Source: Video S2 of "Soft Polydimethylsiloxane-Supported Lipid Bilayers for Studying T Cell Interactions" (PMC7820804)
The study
The authors make fluid lipid bilayers on soft PDMS gels as well as on glass, as model surfaces for T cells to touch, and compare how T cells behave on supports of different stiffness.

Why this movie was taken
It is part of the single-molecule tracking of T cell receptors (TCRs) in the contacts. Jurkat T cells expressing a signalling-disabled rat CD48 were placed on bilayers carrying its binding partner, the adhesion protein rCD2, with no TCR ligand. Blue is rCD2 (Alexa 647) in the bilayer, used to mark the contact; red is the TCR, labelled with UCHT1 anti-CD3ε Fab (Alexa 488). Two-colour TIRF imaging. Left half: glass support; right half: 4 kPa PDMS support. Each half has two rows (two examples), with the overlay on the left and the UCHT1 channel alone in grey on the right. The clock runs from 0 to 2970 ms, about 30 ms per frame. Scale bar 10 µm.

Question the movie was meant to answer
How do single TCRs move in the contacts, and does this differ between glass and soft supports?

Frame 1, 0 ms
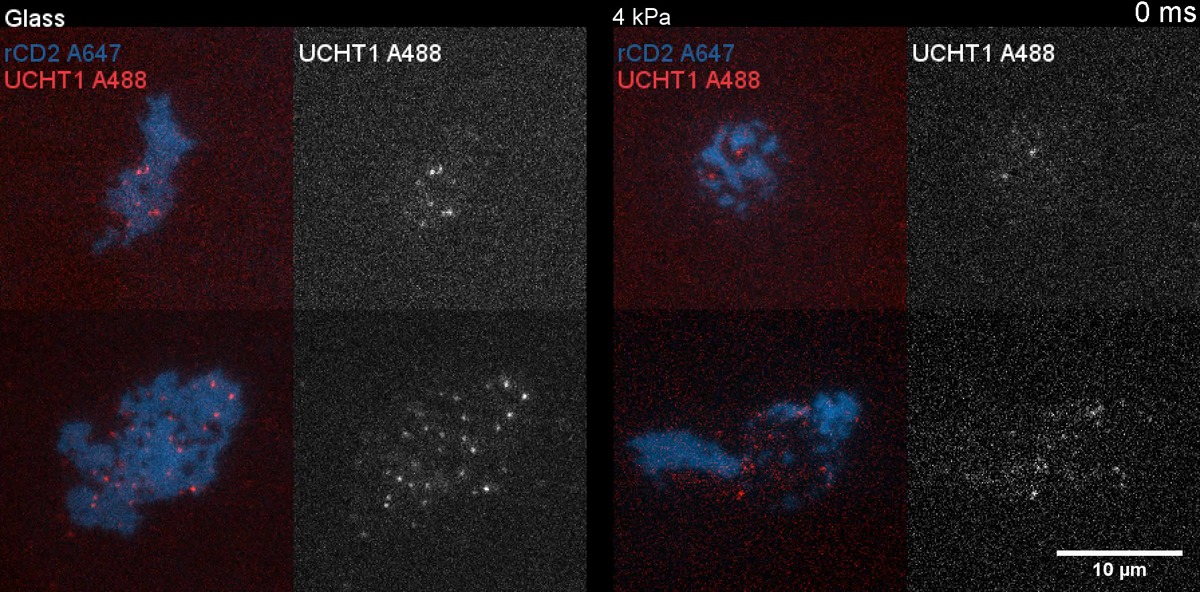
The Jurkat T cells are gripping a fluid membrane through one adhesion pair. rCD2 diffuses in the bilayer, binds rat CD48 on the cell and accumulates where the two membranes lie close together, so its signal maps adhesion. The CD48 cannot signal and the bilayer offers no TCR ligand, so TCRs should move largely as unengaged receptors. In other work, small adhesion pairs like this hold membranes roughly 14 nm apart and exclude the bulky phosphatase CD45, which can favour TCR phosphorylation even without ligand. The question is whether support stiffness alters how TCRs move in such contacts.

Adhesion is already established in all four examples. On glass, rCD2 fills one elongated contact and one broad contact pierced by small gaps, where the membrane is probably not closely apposed. On 4 kPa, one contact is smaller and broken by gaps; the other has a dense patch beside a patchier region, possibly a second cell. UCHT1-labelled TCRs appear as separate spots, most numerous in the broad glass contact, consistent with single receptors or small groups rather than one central cluster. In the lower 4 kPa example they lie mainly in the patchier region. Spots are harder to detect on PDMS, so counts do not compare receptor density. One frame cannot reveal mobility.

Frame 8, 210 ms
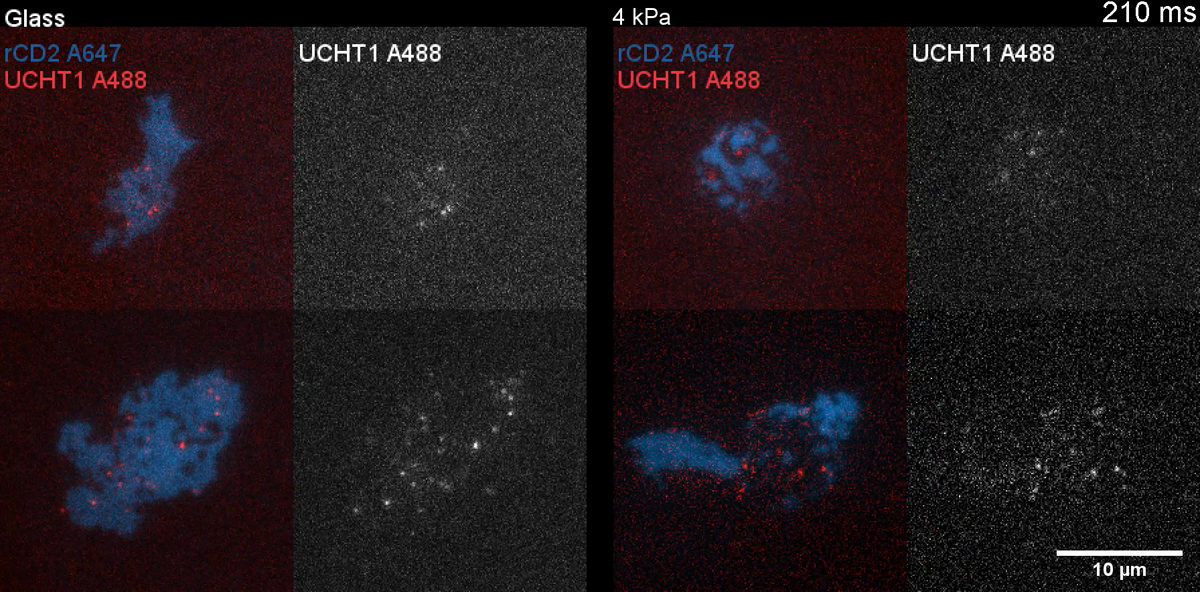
Within the contacts the TCRs are moving individually, without gathering toward a centre, and most move little. Native TCRs tracked in other work diffuse at about 0.08 µm²/s (PMC8488633), which predicts roughly a quarter of a micrometre in 210 ms. On glass many labelled receptors do move that little or less, and a few barely move, possibly because cortical actin beneath the membrane transiently confines them.

One receptor breaks the pattern. From the outer edge of the broad glass contact it runs about 1.1 µm inward by 180 ms, in steps of up to roughly 0.4 µm per frame, then stops. That is too far for the average TCR, so it is probably a briefly unhindered receptor; it stays visible in every frame, which makes a swap of two dyes less likely.

A bright receptor near the lower edge of that contact dims from 150 ms and is lost by about 210 ms, more likely by photobleaching or blinking than by internalisation, which is generally slower. A brighter spot near the contact's middle could be two receptors passing within the resolution limit.

The rCD2 image keeps the same brightness and grain while the TCR signal changes, so it is probably one snapshot repeated: it shows where adhesion was, not whether it is stable. On 4 kPa several receptors stay near their starting places, and noise leaves any stiffness effect unresolved.

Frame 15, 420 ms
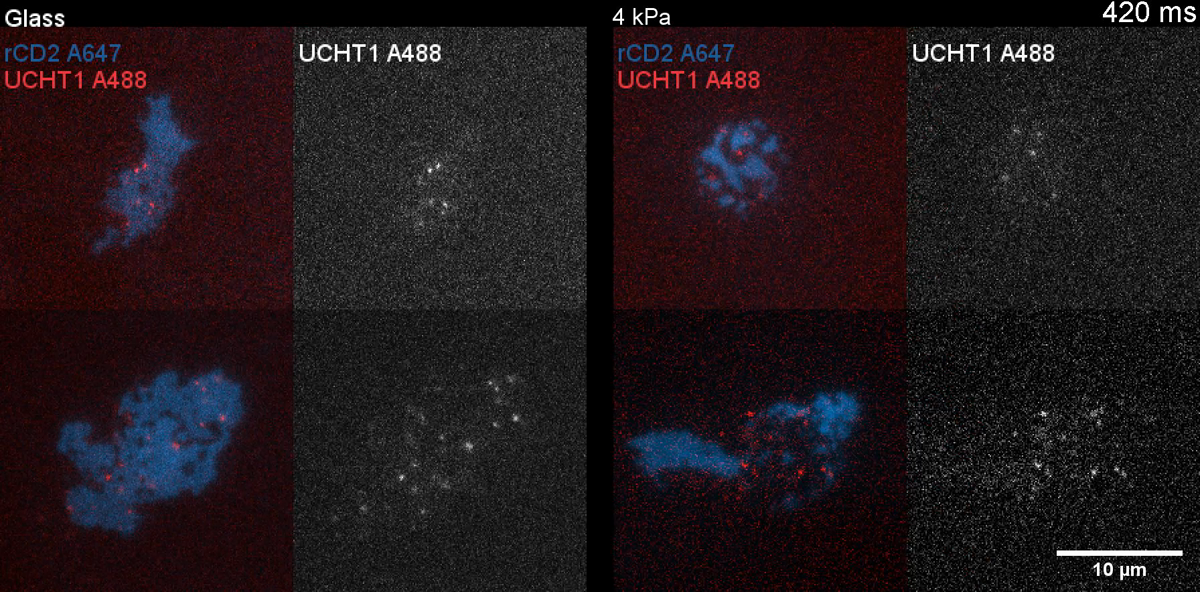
The TCRs continue to wander independently. On glass, the brightest receptor spot in the middle of the broad contact creeps about half a micrometre over 210 ms, and one near its outer edge moves a similar distance. That is at the high end for the slow diffusion quoted earlier, but one short path cannot show whether the motion is directed. In the elongated contact, two spots stay side by side, roughly 0.6 µm apart, without merging, so proximity alone is not binding them together.

A bright spot in the lower lobe of the broad contact dims sharply at about 300 ms, and the central spot dims. Abrupt loss again favours bleaching or blinking.

On 4 kPa, a labelled spot brightens at about 300 ms in a gap at the lower margin of the compact contact and starts to move inward, about a quarter of a micrometre by 420 ms. It could be a receptor or a small vesicle that has come into the TIRF zone. In the lower example, a set of spots in the patchy region stays almost in place, flickering in brightness. These receptors may be confined by cortical actin, but noise hides fast movers, so this is not yet evidence of a stiffness effect.

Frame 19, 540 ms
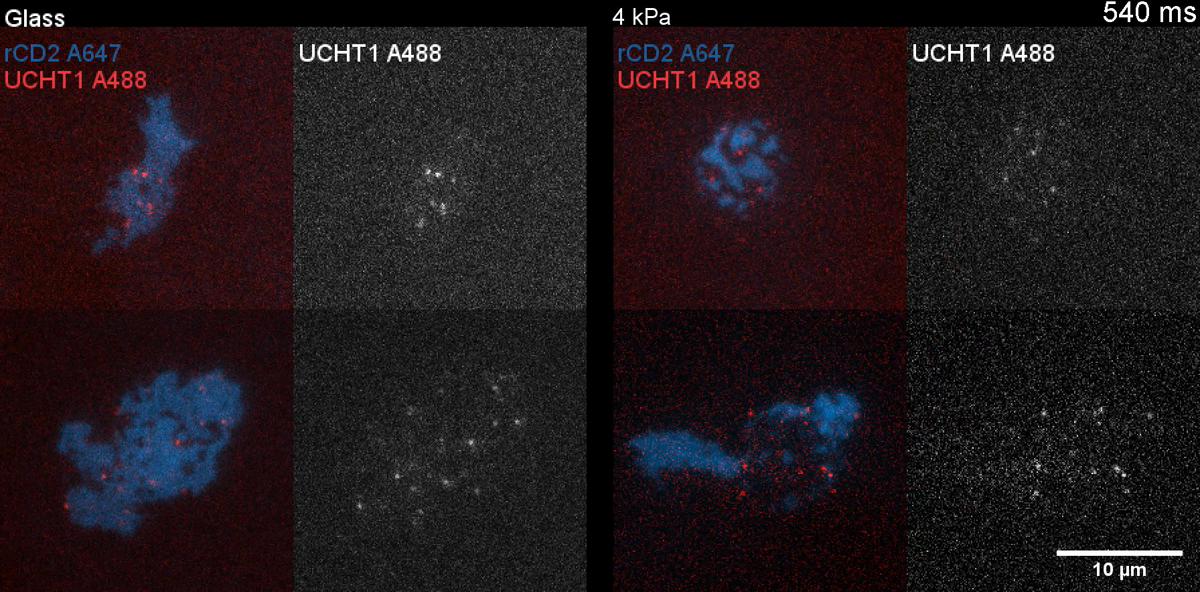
The TCRs keep moving as independent receptors, and the relative motion of a close pair in the elongated glass contact now shows this. One member shifts by roughly 0.7 µm over 120 ms while its neighbour moves little, so the line joining them rotates without the two merging. If a shared tether or cell drift were carrying them, they should have moved together. In the broad glass contact the central receptor moves only about 0.3 µm, so its earlier longer path looks more like random diffusion than transport.

The spot at the lower margin of the compact 4 kPa contact behaves differently. It covers nearly 0.5 µm in these 120 ms, in the direction it was already taking, while the other bright spots of that contact keep their places. Diffusion at the usual TCR rate would give about 0.2 µm in no fixed direction, so this one may be carried rather than diffusing.

In the lower 4 kPa example, a TCR spot is lit again by 450 ms at the outer edge of the dense rCD2 patch, close to where one was seen in the first 200 ms, which favours blinking. One in the patchy region disappears between 510 and 540 ms, by blinking or bleaching. Several others hold their places, perhaps confined by cortical actin. A stiffness effect remains unresolved.

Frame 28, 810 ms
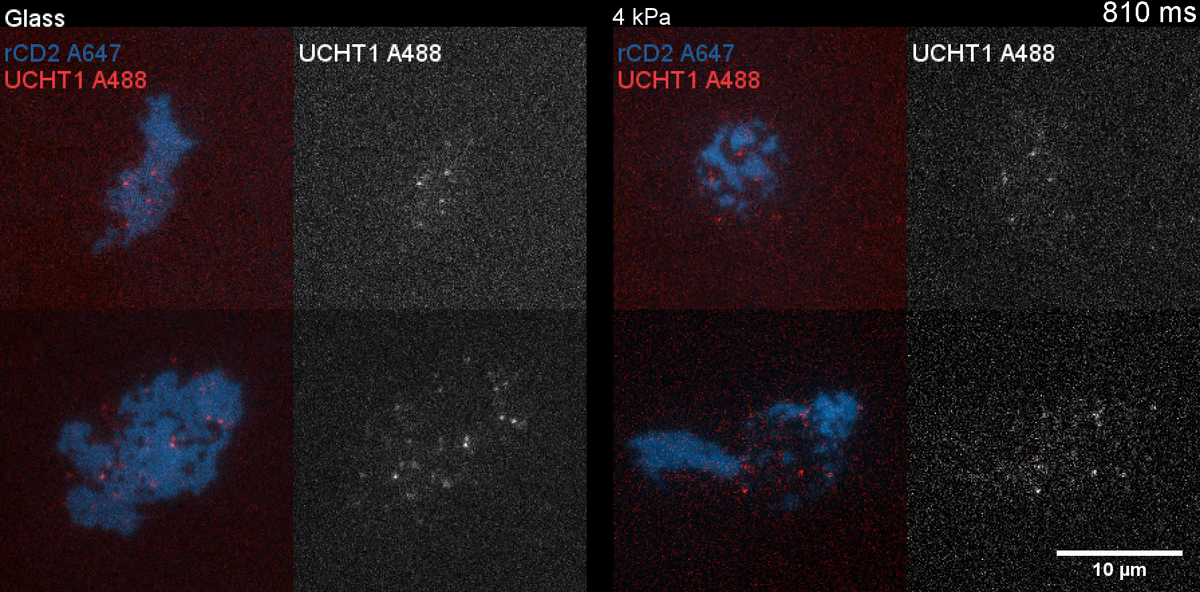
In the compact 4 kPa contact something is now being carried rather than diffusing. The labelled spot that lit up at the lower margin at 300 ms travels another 0.8 µm in this interval, about 1.6 µm along one straight line in 510 ms, while two other spots in the same contact stay put. Free diffusion at the usual TCR rate would give about 0.4 µm, and movement of the whole cell would have shifted the others too. Its speed, near 3 µm/s, is also far above actin flow in Jurkat contacts, which averages about 0.09 µm/s (PMC2912367). It is probably TCR-bound Fab inside a small vesicle pulled along a microtubule; TCRs do cycle through endosomes (PMC7609836), but no vesicle or microtubule marker is present.

In the patchier example, the receptor beside the dense rCD2 patch moves roughly half a micrometre. Of two neighbours near the patchy region's outer side, one disappears by 600 ms, most likely by bleaching, and the other remains almost fixed. Cortical confinement could hold it, though Fab stuck to the support would look similar.

On glass, one member of the close pair in the elongated contact dims from about 630 ms. The bright spot now over 2 µm from the remaining one lit up separately at about 570 ms, so it does not show the pair separating. In the broad contact, the bright central spot resolves after 690 ms into two, about 0.6 µm apart by 810 ms: it was probably two overlapping receptors.

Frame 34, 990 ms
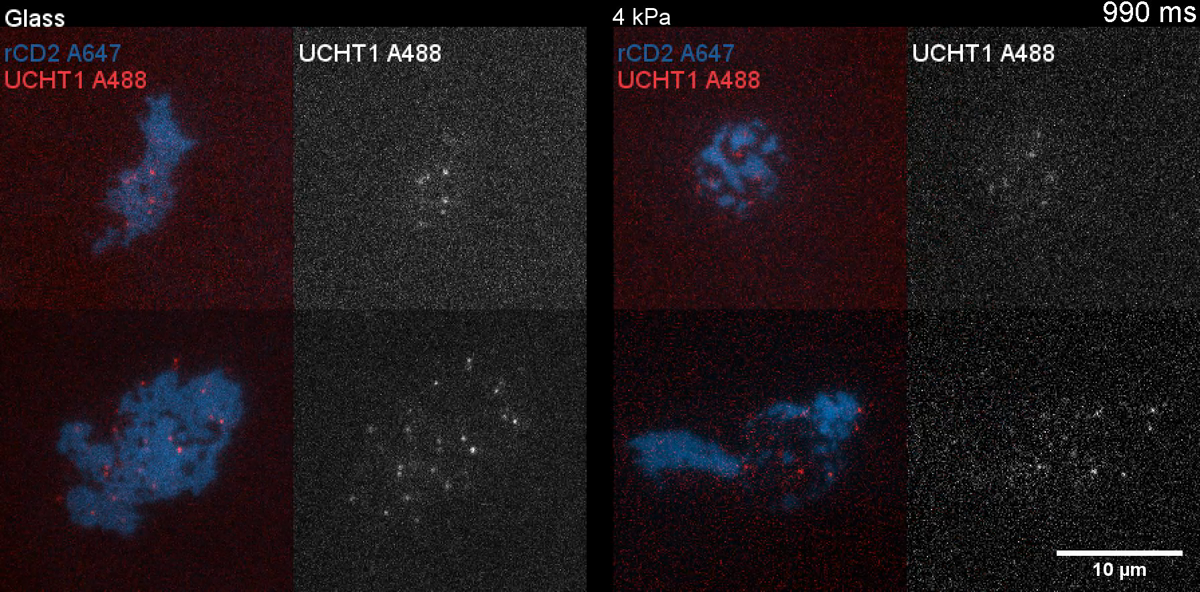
The TCRs remain dispersed and mobile, and some separate instead of gathering. In the broad glass contact, the two receptors that had shared the bright central spot move from about 0.6 µm to 1.1 µm apart by 990 ms. Their earlier brightness was therefore optical overlap rather than a cluster, and the earlier central track probably mixed two receptors. Others barely move, including the bright receptor near the contact's outer side and several in the elongated contact.

Just beyond the broad contact's edge, a receptor brightens and persists outside the rCD2 zone. TIRF probably reaches it because the unadhered membrane there still lies close to the bilayer, so TCRs are not limited to adhered membrane.

On 4 kPa, the spot being carried across the compact contact nearly stalls, advancing only about 0.2 µm in 180 ms without turning back. Pausing on the same line is common for motor-driven cargo, though a short slow stretch could also be chance. In the patchier example two receptors stay within about 0.1 µm, whereas a bright neighbour is lost, probably by bleaching. By 990 ms two spots flank the dense patch. Held receptors are present on both supports and give no stiffness difference.

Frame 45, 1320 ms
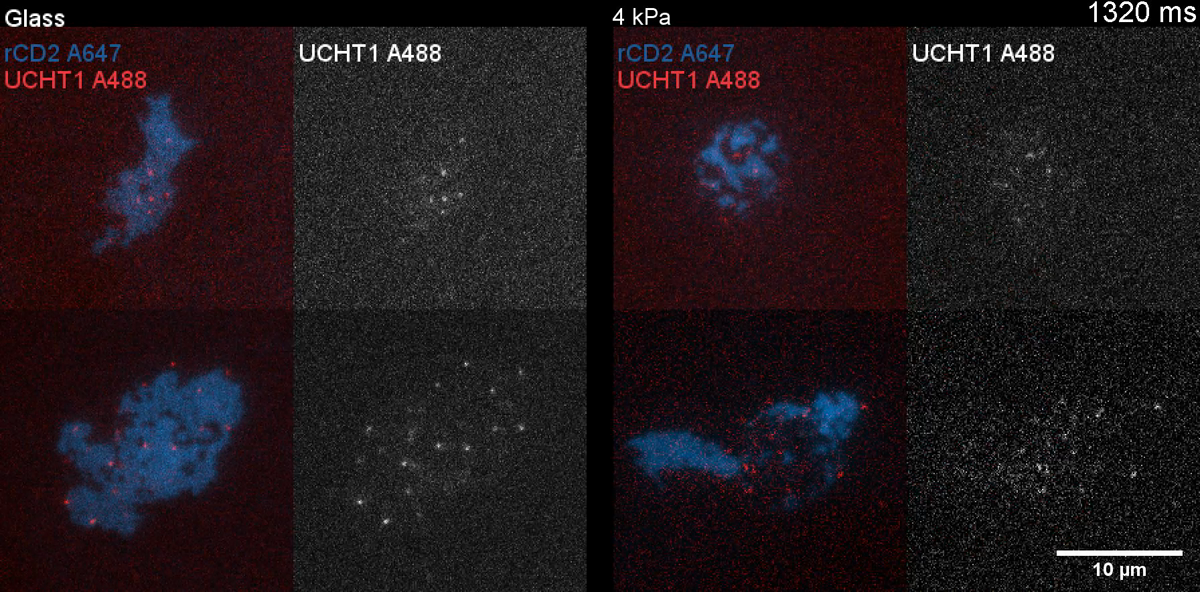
On the soft support, transport across the compact contact resumes. The carried spot moves on by nearly 0.6 µm along its earlier line, over an rCD2-rich patch. Its path takes no account of the adhesion pattern, which would fit cargo just inside the cell better than a receptor in the membrane.

In the patchier example a held receptor seems to hop. One near the outer side of the patchy region stays put until about 1170 ms, and at 1200 ms a spot is lit about 0.85 µm away, which stays there to 1320 ms. Ordinary diffusion predicts only about 0.1 µm in 30 ms, so this could be a jump between actin-bounded patches, but one dye going dark as a neighbour lights up fits at least as well. The lower of the two receptors flanking the dense patch is lost by about 1230 ms, probably by bleaching.

On glass, a receptor in the broad contact's lower lobe creeps about 0.7 µm, while several in the elongated contact remain near their starting places. A receptor becomes visible in that contact's narrow tail from about 1050 ms, shifts roughly half a micrometre, then settles. Two close spots in the broad contact briefly make one bright spot around 1140 ms, which then fades: transient overlap, not lasting clustering. Of the central pair noted at 990 ms, only one spot is left by about 1110 ms, so continued separation cannot be claimed. Stiffness remains unresolved.

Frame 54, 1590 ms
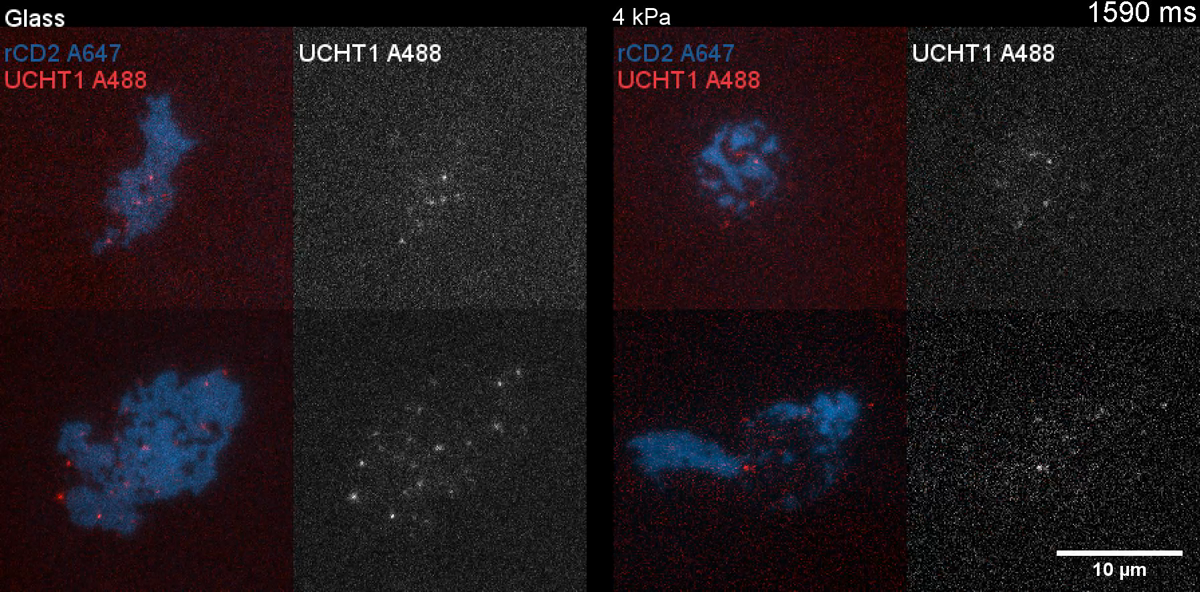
TCRs on glass continue to roam independently, including at the margins of adhesion. In the broad glass contact, a receptor at the outer edge drifts about 0.7 µm outward, ending just beyond the rCD2 zone. If it is one receptor throughout, the adhesion boundary did not trap it; its brightening by 1500 ms may mean that a second spot overlaps it. A lower-lobe receptor moves a similar distance inward, so there is no shared direction as drift or actin flow would produce. In the elongated contact, the receptor in the narrow tail flickers but stays in place.

In the compact 4 kPa contact the carried spot moves another 0.7 µm in 270 ms, again along the same line and at about 2.7 µm/s, past a bright spot that stays in a gap in the rCD2. Random steps would by now have turned it back, so directed transport is the better reading.

In the patchier example, the spot that may have arrived by a hop holds until 1410 ms, then fades at 1440 ms, probably bleached or blinking. Another, where the large elongated patch meets the patchy region, stays within about 0.2 µm throughout, while the one outside the dense patch moves roughly half a micrometre. Confinement, or stuck Fab, could explain the fixed spot. Stiffness remains unresolved.

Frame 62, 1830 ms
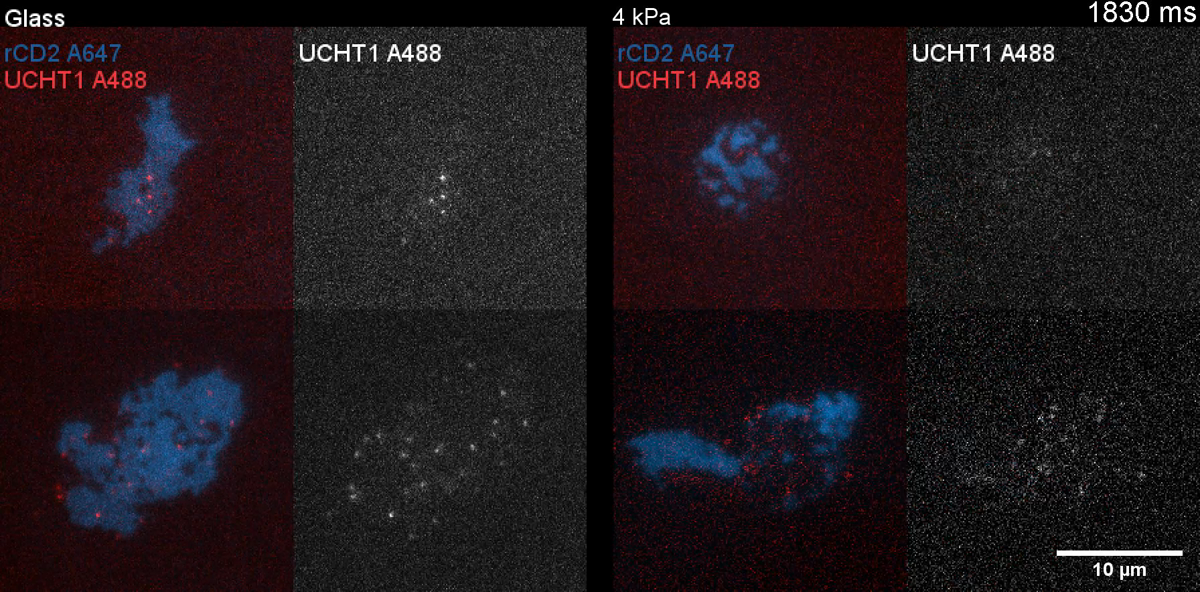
Receptors held at fixed sites go dark and return, while the carried spot on the soft support keeps travelling. In the elongated glass contact, a receptor held at one site until about 1560 ms goes dark, then is lit in the same place from 1710 ms. Blinking of one held molecule is the simplest explanation, held by local actin or stuck outright. The uppermost bright receptor there stays within about 0.25 µm.

At the outer margin of the broad glass contact, the bright spot that drifted outward dims, and by 1830 ms two weaker spots lie about 0.8 µm apart. That supports my suggestion that two receptors overlapped, so its 0.7 µm path may not belong to one molecule. The lower-lobe receptor wanders within about 0.4 µm and ends close to where it began.

In the compact 4 kPa contact, the carried spot advances another 0.6 µm at its usual speed but grows fainter, while several other spots are lost and the one in the central gap stays. In the patchier example, the site on the outer side that went dark near 1170 ms is lit again from 1620 to 1740 ms while another spot remains visible beyond it, so the apparent hop was more likely two dyes. The fixed receptor at the junction is lost by 1680 ms, probably through bleaching. The one outside the dense patch vanishes, returns in place at 1680 ms, then disappears again: probably blinking.

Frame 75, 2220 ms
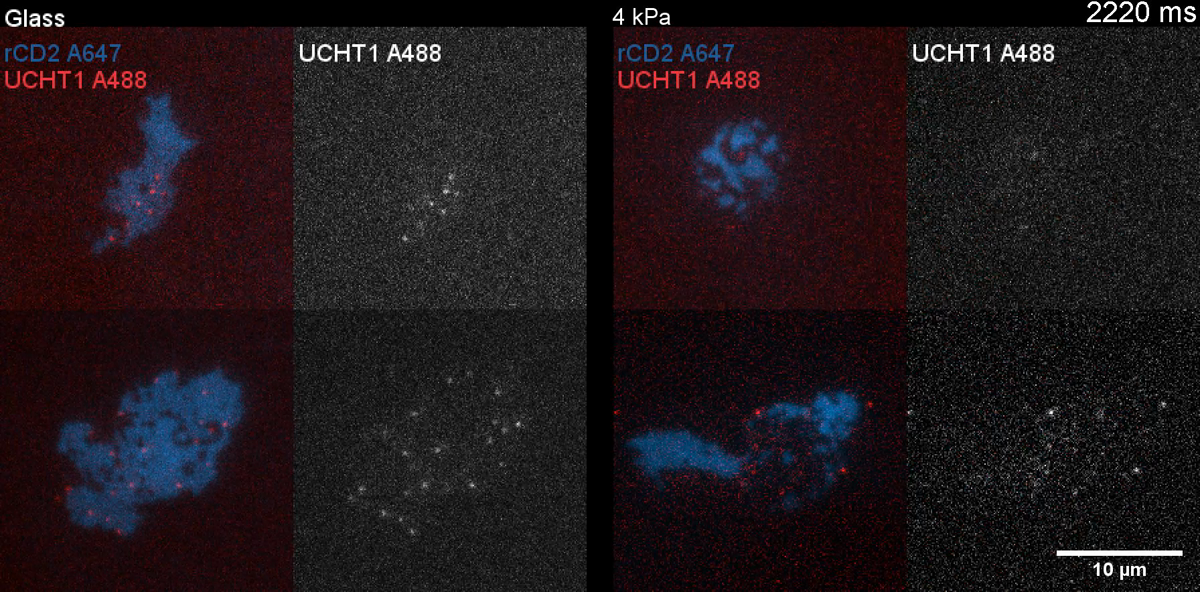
The transport across the soft-support contact ends within this interval. The carried spot covers a last half micrometre, still in line and near 3 µm/s, fades, and is gone after about 2010 ms. In all it went about 4 µm in 1.7 s; ordinary TCR diffusion would give about 0.75 µm. Fading over several frames fits a vesicle leaving the shallow TIRF zone, though bleaching is possible.

Surface TCRs again include held and moving ones. In the elongated glass contact, the uppermost receptor, nearly still over the previous interval, stays near its place until about 1950 ms, then shifts about 0.7 µm by 2220 ms. The tail receptor hardly moves, as it has since about 1230 ms. Neighbours in one continuous membrane thus differ, and a shift of the whole cell cannot explain it. Local actin confinement could, although the tail spot might be stuck Fab. In the lower lobe of the broad contact, three spots are visible by 2220 ms, too close together to say which continues the earlier track.

In the patchier 4 kPa example, a receptor at the patchy region's upper edge stays within about 0.4 µm, while one on its outer side creeps roughly 0.5 µm. Outside the dense patch, a spot seen at 1890 ms returns in almost the same place at 2220 ms, which favours blinking of a nearly fixed molecule. These tracks still show no clear stiffness effect.

